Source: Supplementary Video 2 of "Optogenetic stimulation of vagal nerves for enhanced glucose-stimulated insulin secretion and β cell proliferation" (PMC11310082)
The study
The authors use ChAT-ChR2 mice, in which cholinergic neurons, including vagal nerves, express the blue-light-sensitive channel ChR2 fused to EYFP. In the LED method, an optical fibre in a silicon cuff around the oesophagus below the diaphragm delivers blue light (470 nm) to the vagal nerve. They ask what stimulating it does to the pancreas and to other abdominal organs.

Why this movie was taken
It is the recording before LED stimulation, paired with another made after stimulation starts. The mouse is anaesthetised, the abdomen is opened along the ventral midline and the intestines are exposed under a stereomicroscope (Nikon SMZ1270). Single colour view; no fluorescence is shown. Dark blue spots are tissue dye put on the intestine as marks; the authors tracked a dye mark with Kinovea software, and the small overlay on one mark is probably this tracking. The white strip is not explained. The analysis used 10 s per period; no clock or scale bar is visible in the frames supplied.

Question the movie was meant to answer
How, and how far, does the marked intestine move without vagal photostimulation?

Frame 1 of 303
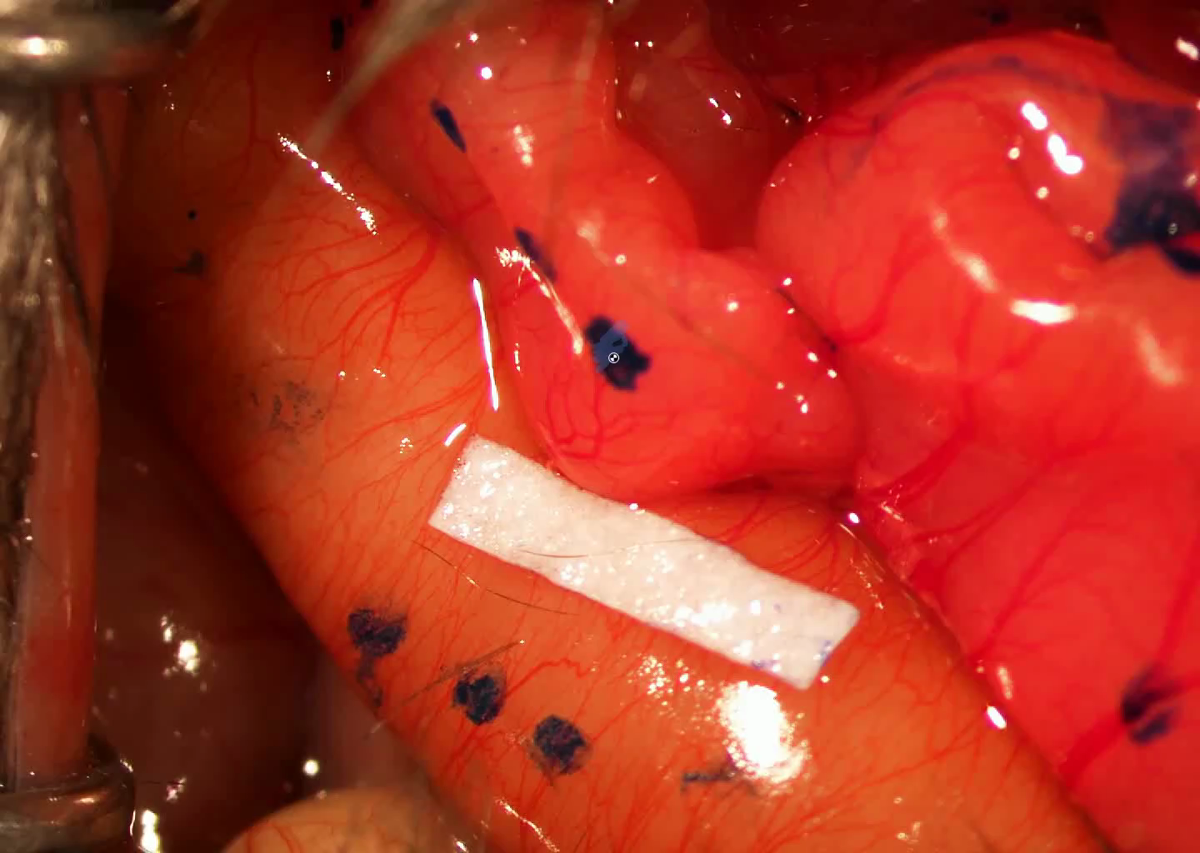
The exposed intestine is a muscular tube that can move without orders from the brain. In its wall, interstitial cells of Cajal pace the smooth muscle with electrical slow waves, and enteric neurons decide which waves become contractions: circular muscle narrows the tube, and longitudinal muscle shortens it. Vagal fibres mostly adjust this circuitry, with acetylcholine exciting enteric neurons, which in turn release acetylcholine onto muscle muscarinic receptors. The experiment will ask what driving ChR2-bearing vagal fibres adds; here the light is off, so any movement reflects intrinsic pacing, residual nerve activity and passive shifts from breathing or neighbouring loops.

Blood fills fine vessels branching across the wall, so the gut is probably perfused, though flow itself cannot be followed here. The widest loop is smooth and rounded with no constriction ring, and the yellowish tone through its thin wall suggests it is distended by contents and relaxed along this stretch. The redder loop beside it, which carries the tracked dye mark, is narrower and sharply bent; its indented outline could mean local muscle tone or simply folding. Dye marks on both loops will report wall displacement, though one still cannot show whether the muscle is active, and anaesthesia and surgery probably dampen baseline motility.

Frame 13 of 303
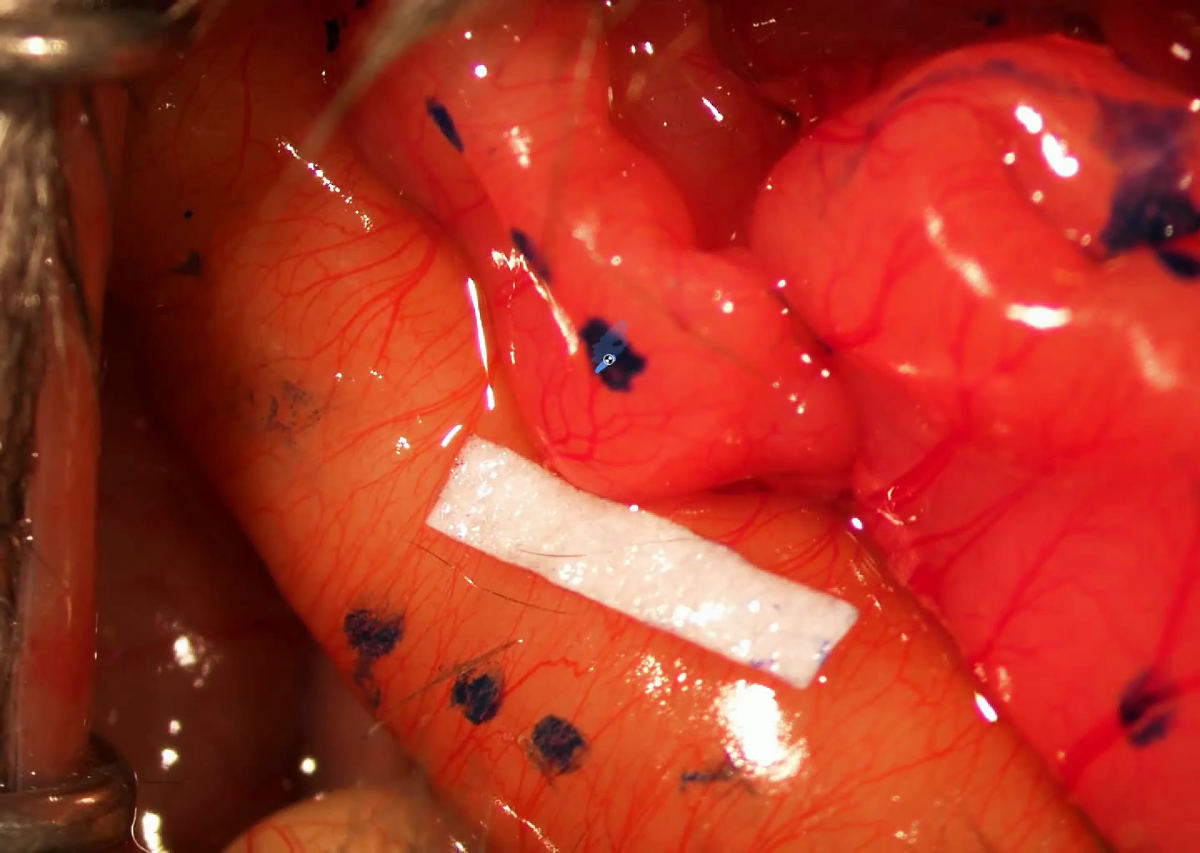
The gut loops are given one brief push, most likely by a breath, while their own muscle shows no clear contraction. All loops move together, peak near frame 7 and are almost back by frame 13. The tracked dye mark is carried about a quarter of its own length, the wide loop's marks less and the bulging loop farthest, as expected if the diaphragm pushes on loops with different tethering. The retractor is nudged very slightly the opposite way, which fits a force that also reaches the abdominal wall it presumably braces.

If the 303 frames span the 10 s analysis period, the whole push lasts about a third of a second. Slow waves in the mouse's proximal small intestine come about 40 times a minute, one every 1.5 s or so (PMC7817771), so a contraction driven by one would normally be slower. No loop narrows into a ring, and the row of dye marks on the wide loop keeps its spacing to within about 1%, so neither circular nor longitudinal muscle visibly shortens. The tracked mark therefore mostly reports passive transport so far, though slower contractions could still emerge, and one push cannot yet give a rhythm.

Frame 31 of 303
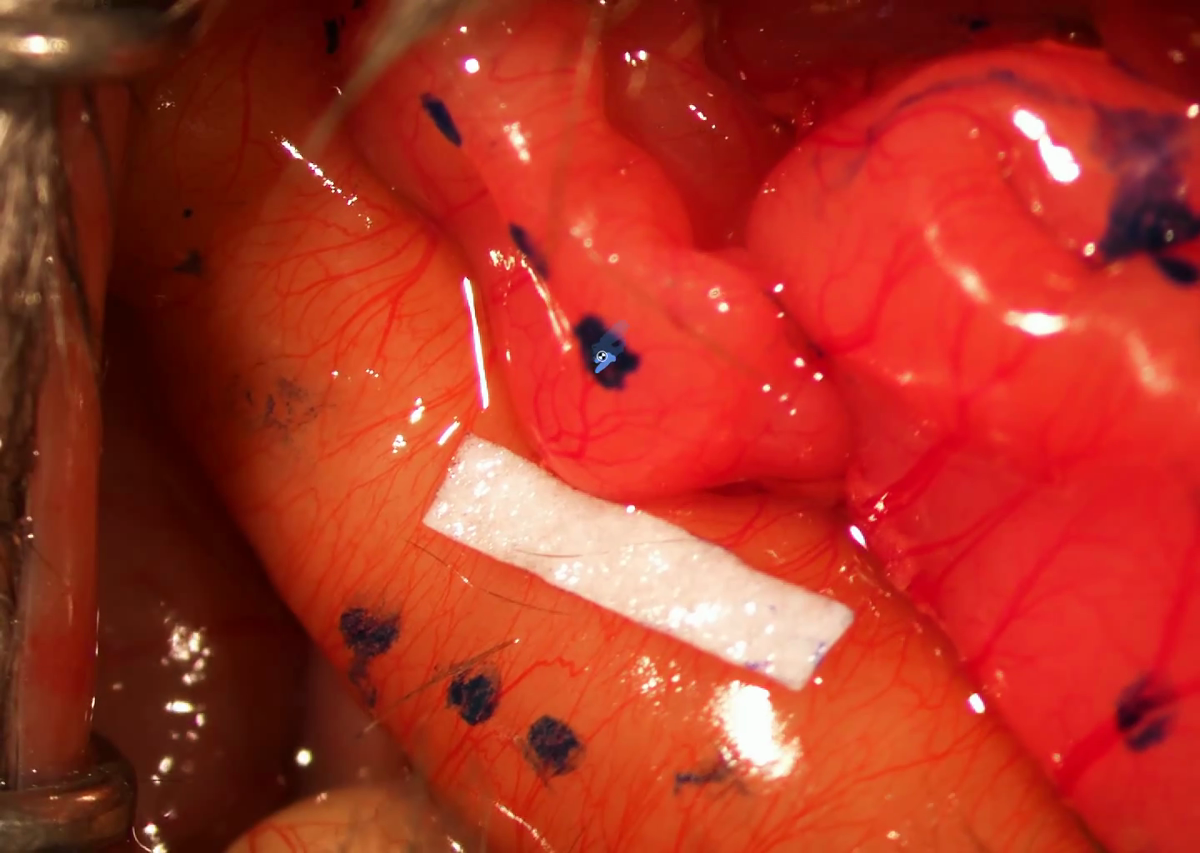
The gut rests and is then pushed a second time, again most likely by a breath, and its own muscle still makes no recognisable contraction. The loops finish settling by about frame 20 and hold nearly still to 26. They are then displaced together, peak near 29-30 and are only partly back at 31. The tracked mark and the wide loop's dye row move in the same direction, and both rows of marks keep their spacing to within about 1-2%, so longitudinal muscle is not measurably shortening and no circular constriction appears.

The bulging, dye-stained loop beside the tracked one again travels farthest in the same push and keeps its rounded form, so it is probably just the most loosely tethered or most directly pushed.

This peak comes about 23 frames after the first, roughly three quarters of a second under the assumed 10 s span, or nearly 80 per minute. That is a plausible breathing rate for an anaesthetised mouse: spontaneously breathing mice under propofol averaged about 70 per minute with wide scatter, though other anaesthetics gave faster rates (PMC8493718). Breathing remains the likeliest driver.

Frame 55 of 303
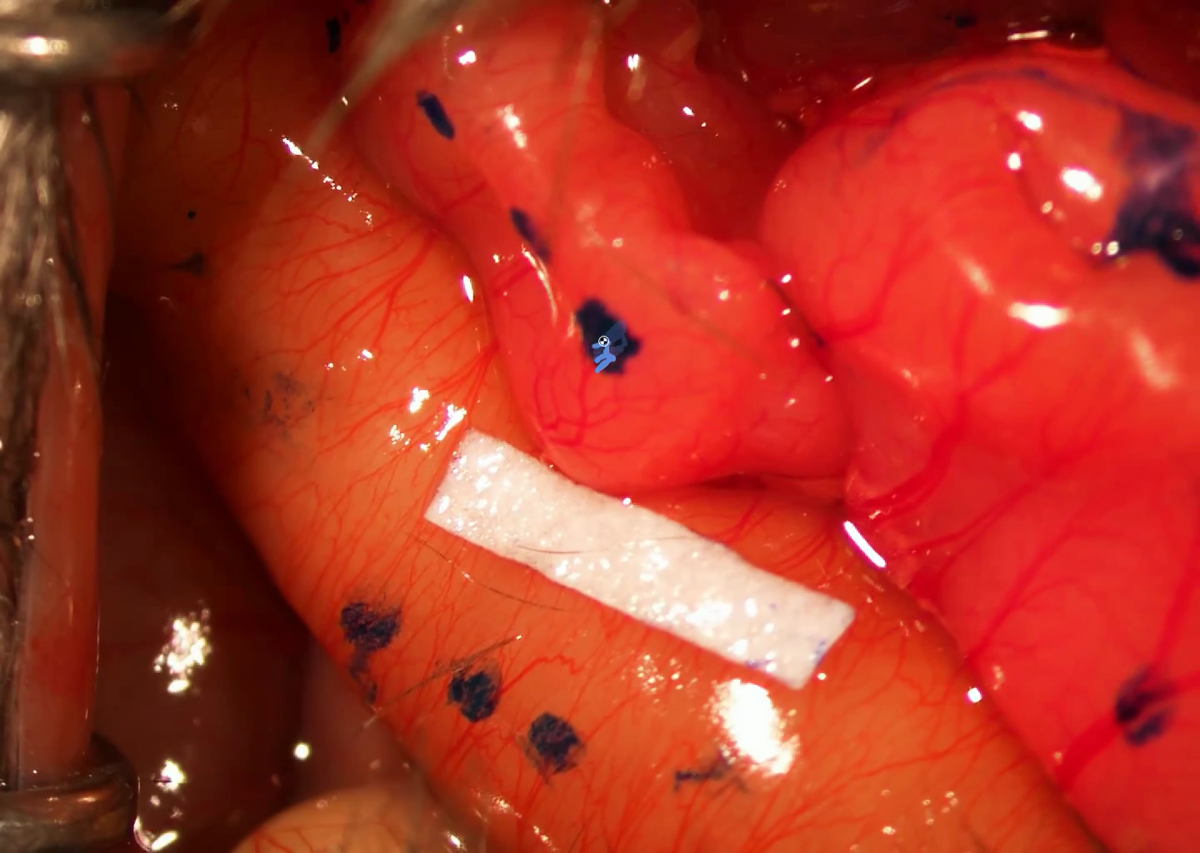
The tracked loop now adds a slower movement that breathing alone does not easily explain, and a third breath-like push then crosses the whole gut. The loops recoil from the last push by about frame 35. From then to about 45 the tracked mark creeps away from the wide loop, while the wide loop's marks follow only slightly and the neighbouring bulging loop draws away from the tracked one. The push itself begins near 48, carries every loop in the same direction, peaks at 53, and is partly recoiled at 55. It arrives about 23 frames after the last peak.

Between pushes, loops parting in different directions suggest a local force, probably a weak intrinsic contraction or tone change in one of them or in a hidden adjoining segment. Longitudinal muscle is a candidate, since the two upper marks on the tracked loop come about 2-3% closer, though tilting could do the same. Contents moving inside the loops, or sliding on the mesentery, remain alternatives, and no constriction ring appears. My earlier reading of mostly passive transport is therefore less secure: this mark may also carry spontaneous, light-independent motility.

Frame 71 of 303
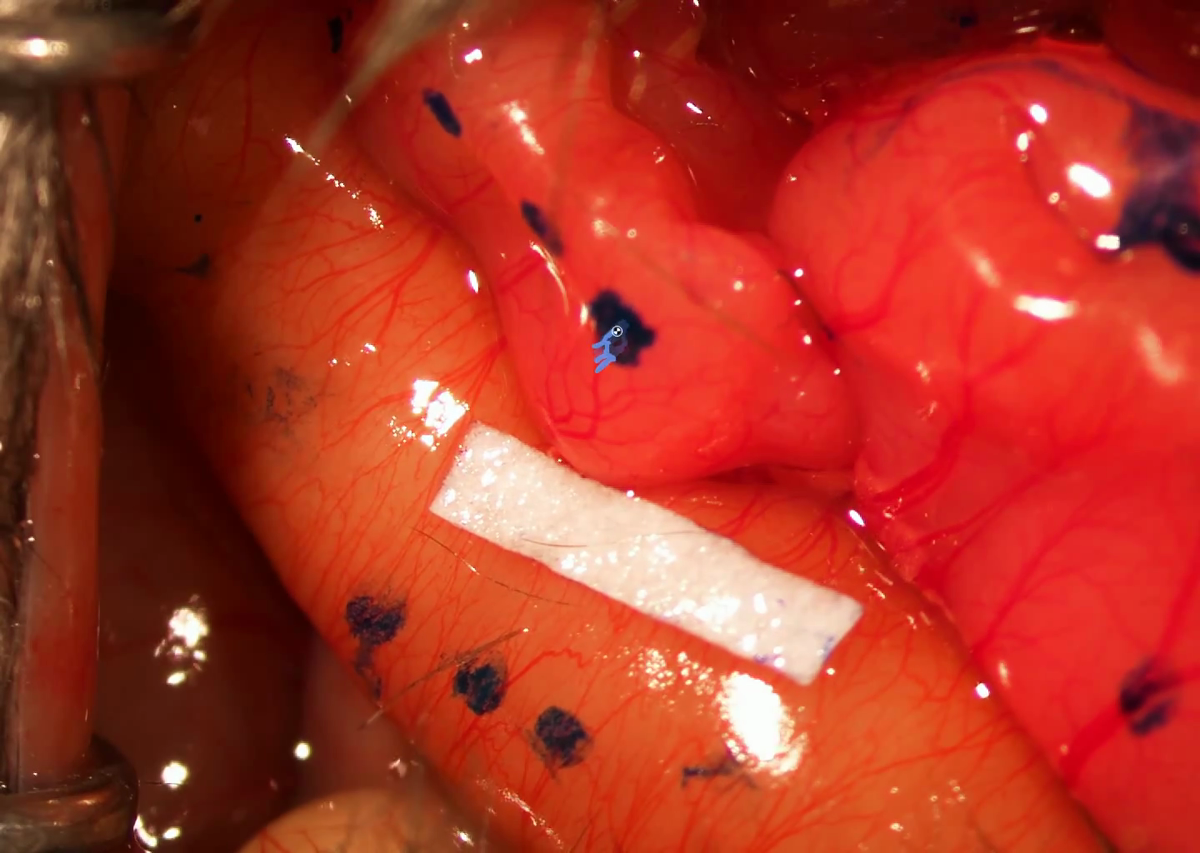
The exposed gut recoils from the last push and then keeps shifting slowly as a group, with a larger movement in the tracked loop. The wide loop, both redder loops and the white strip all move in the same direction while the retractor hardly moves, which fits pressure passed between loops, or a slow movement of unseen bowel. The tracked mark travels roughly twice as far as the wide-loop marks. It goes fastest at the start, during the recoil, then creeps on to frame 71 instead of stopping at its earlier resting place.

That surplus could reflect a slow tone change in or near the tracked loop, but also looser mesenteric tethering or tilting. The loop's two upper marks come about 1-2% closer again, extending the small approach seen earlier, while the lower pair keeps its spacing. Weak longitudinal shortening upstream is therefore possible, but a loop that is also turning toward or away from the viewer would look the same, and no circular constriction forms. The bulging loop now moves with its neighbour instead of parting from it, which weakens my earlier case for a local contraction. Light-independent motility remains possible, but weak.

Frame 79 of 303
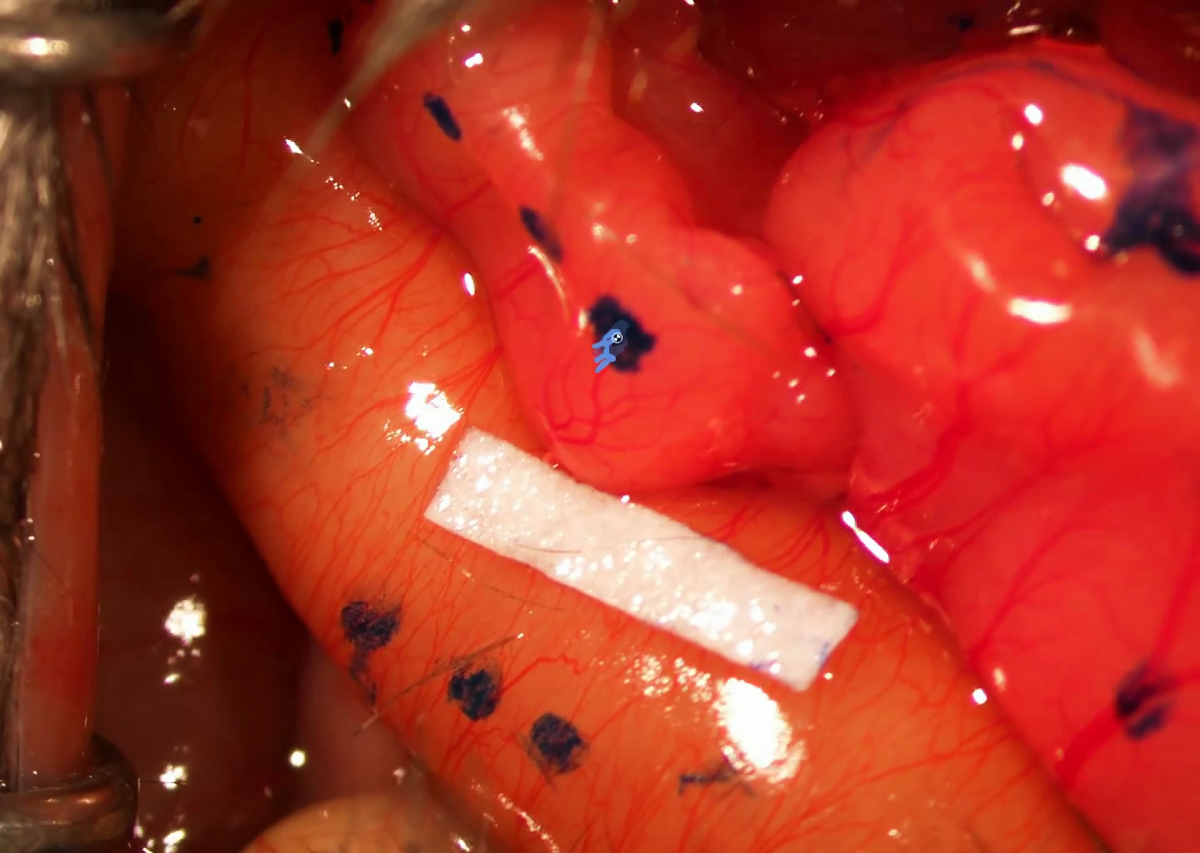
Another quick push, probably a breath, now displaces the gut, and again no loop shows a contraction of its own. All loops are nearly still until frame 72, move together to a peak around frames 75-76, and are partway back by 79. The bulging loop travels farthest and recovers most of its excursion. The wide loop and the tracked mark travel less and keep a small offset.

At the assumed 10 s span this pulse lasts about a quarter of a second, too brief for one slow-wave cycle but plausible for a short inspiratory movement followed by a pause. The bulging loop's larger excursion probably reflects looser tethering or a more direct push from the diaphragm.

Along the tracked loop the lower marks keep their spacing, while the upper pair opens by about 2% as the push arrives. That is the opposite of longitudinal shortening. It also shows that a passive shove can change this spacing as much as the slow approach did, so tilt or stretch may explain both. The outline gains no constriction. The leftover offset may be unfinished recoil, slow settling of the loops or weak tone elsewhere; this interval cannot separate them.

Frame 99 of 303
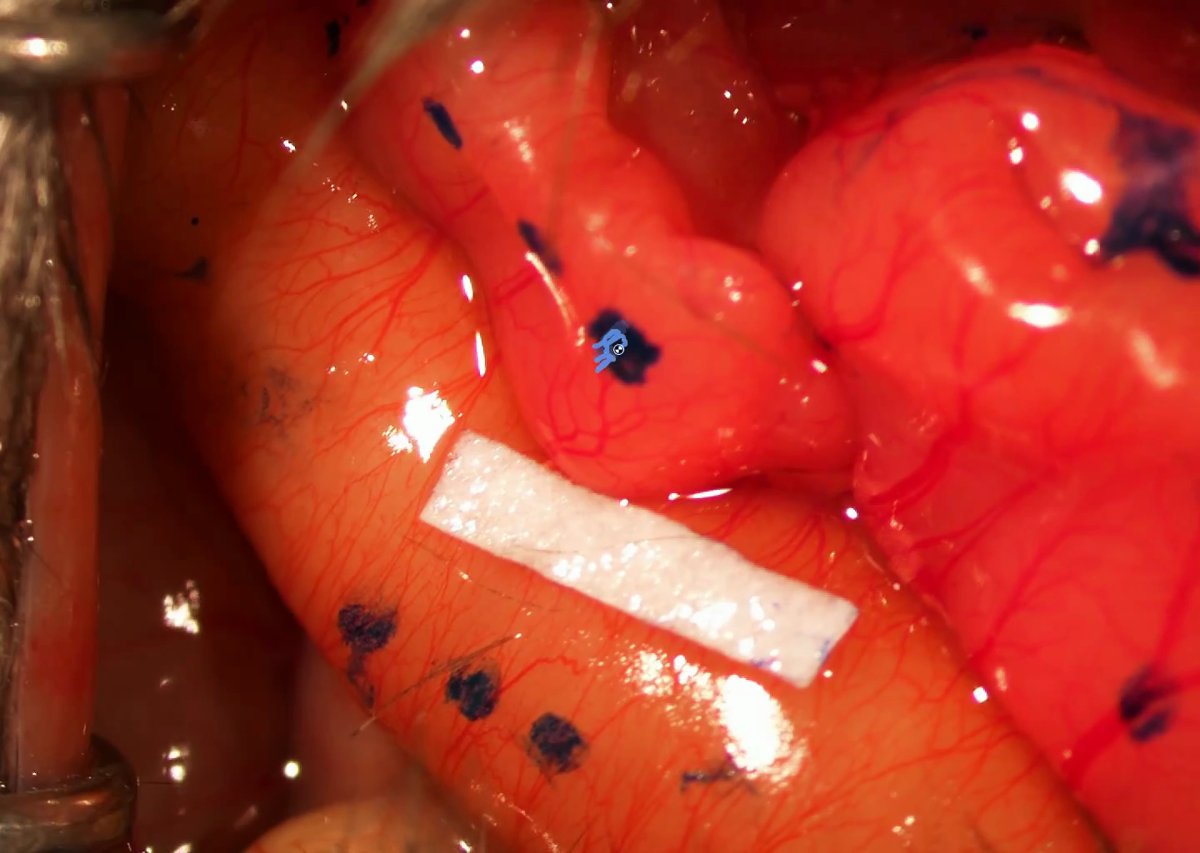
The tracked loop drifts back toward the wide loop's strip during the pause, then catches the start of the next push, probably a breath. After the recoil ends near frame 87, its dye mark keeps sinking slowly toward the strip while the wide loop's own marks hold almost still. This partly undoes the earlier outward drift. From about frame 97 the mark, the wide loop and the bulging loop are displaced together, and frame 99 still catches them on the way out. This onset comes about 24 frames after the last push began, which strengthens breathing as the pacemaker.

Within the tracked loop, the two lower marks travel about twice as far over the interval as the uppermost one. The upper pair moves about 2% farther apart, so longitudinal muscle is not visibly shortening. Because the spacing reopens as the loop sinks back, it seems tied to the loop's position, as tilting about a more tethered upper end would make it, although a relaxing longitudinal layer could do the same. The loop's far-side indentation persists and no ring travels along the tube. Weak spontaneous tone therefore remains unproven.

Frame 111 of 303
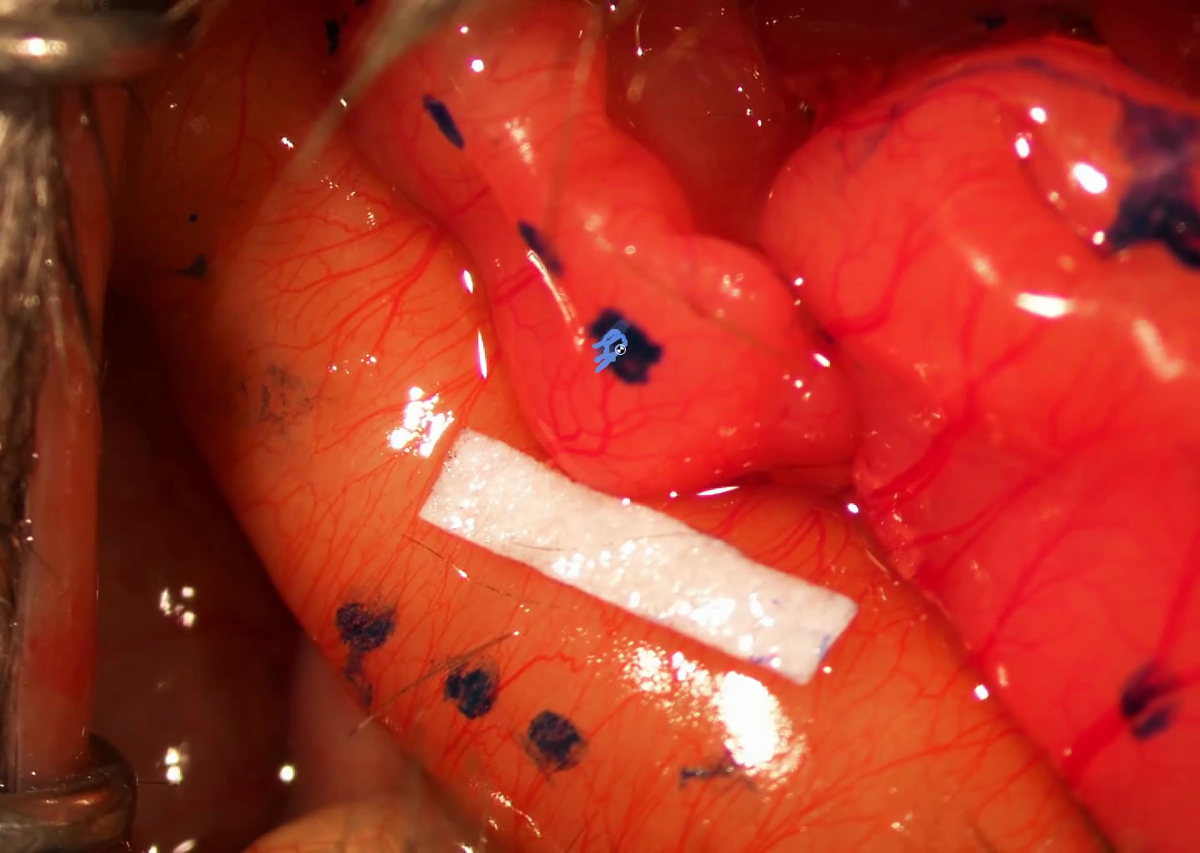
The gut finishes being pushed by what is probably a breath, then rests, with no contraction of its own. The bulging loop is still travelling at frame 99, reaches its furthest point near frame 101, returns by about 105 and then stays almost still. The tracked loop shares this brief shift. So does the wide loop, but it settles a little nearer the retractor than it lay before the push, so a fast shove can leave a small lasting change of position.

This peak follows the one at frames 75-76 by about 25 frames. At the assumed 10 s span that is roughly 70 per minute, plausible for breathing under anaesthesia, and the quick push followed by a longer rest fits inspiration and an expiratory pause.

The tracked mark ends almost where it began, and the marks along its loop keep their spacing to within about 1-2%, so longitudinal muscle shows no shortening. The loop's indentation persists without deepening or travelling, favouring a fold or steady tone over peristalsis. Slow waves could still be running below the threshold for visible contraction.

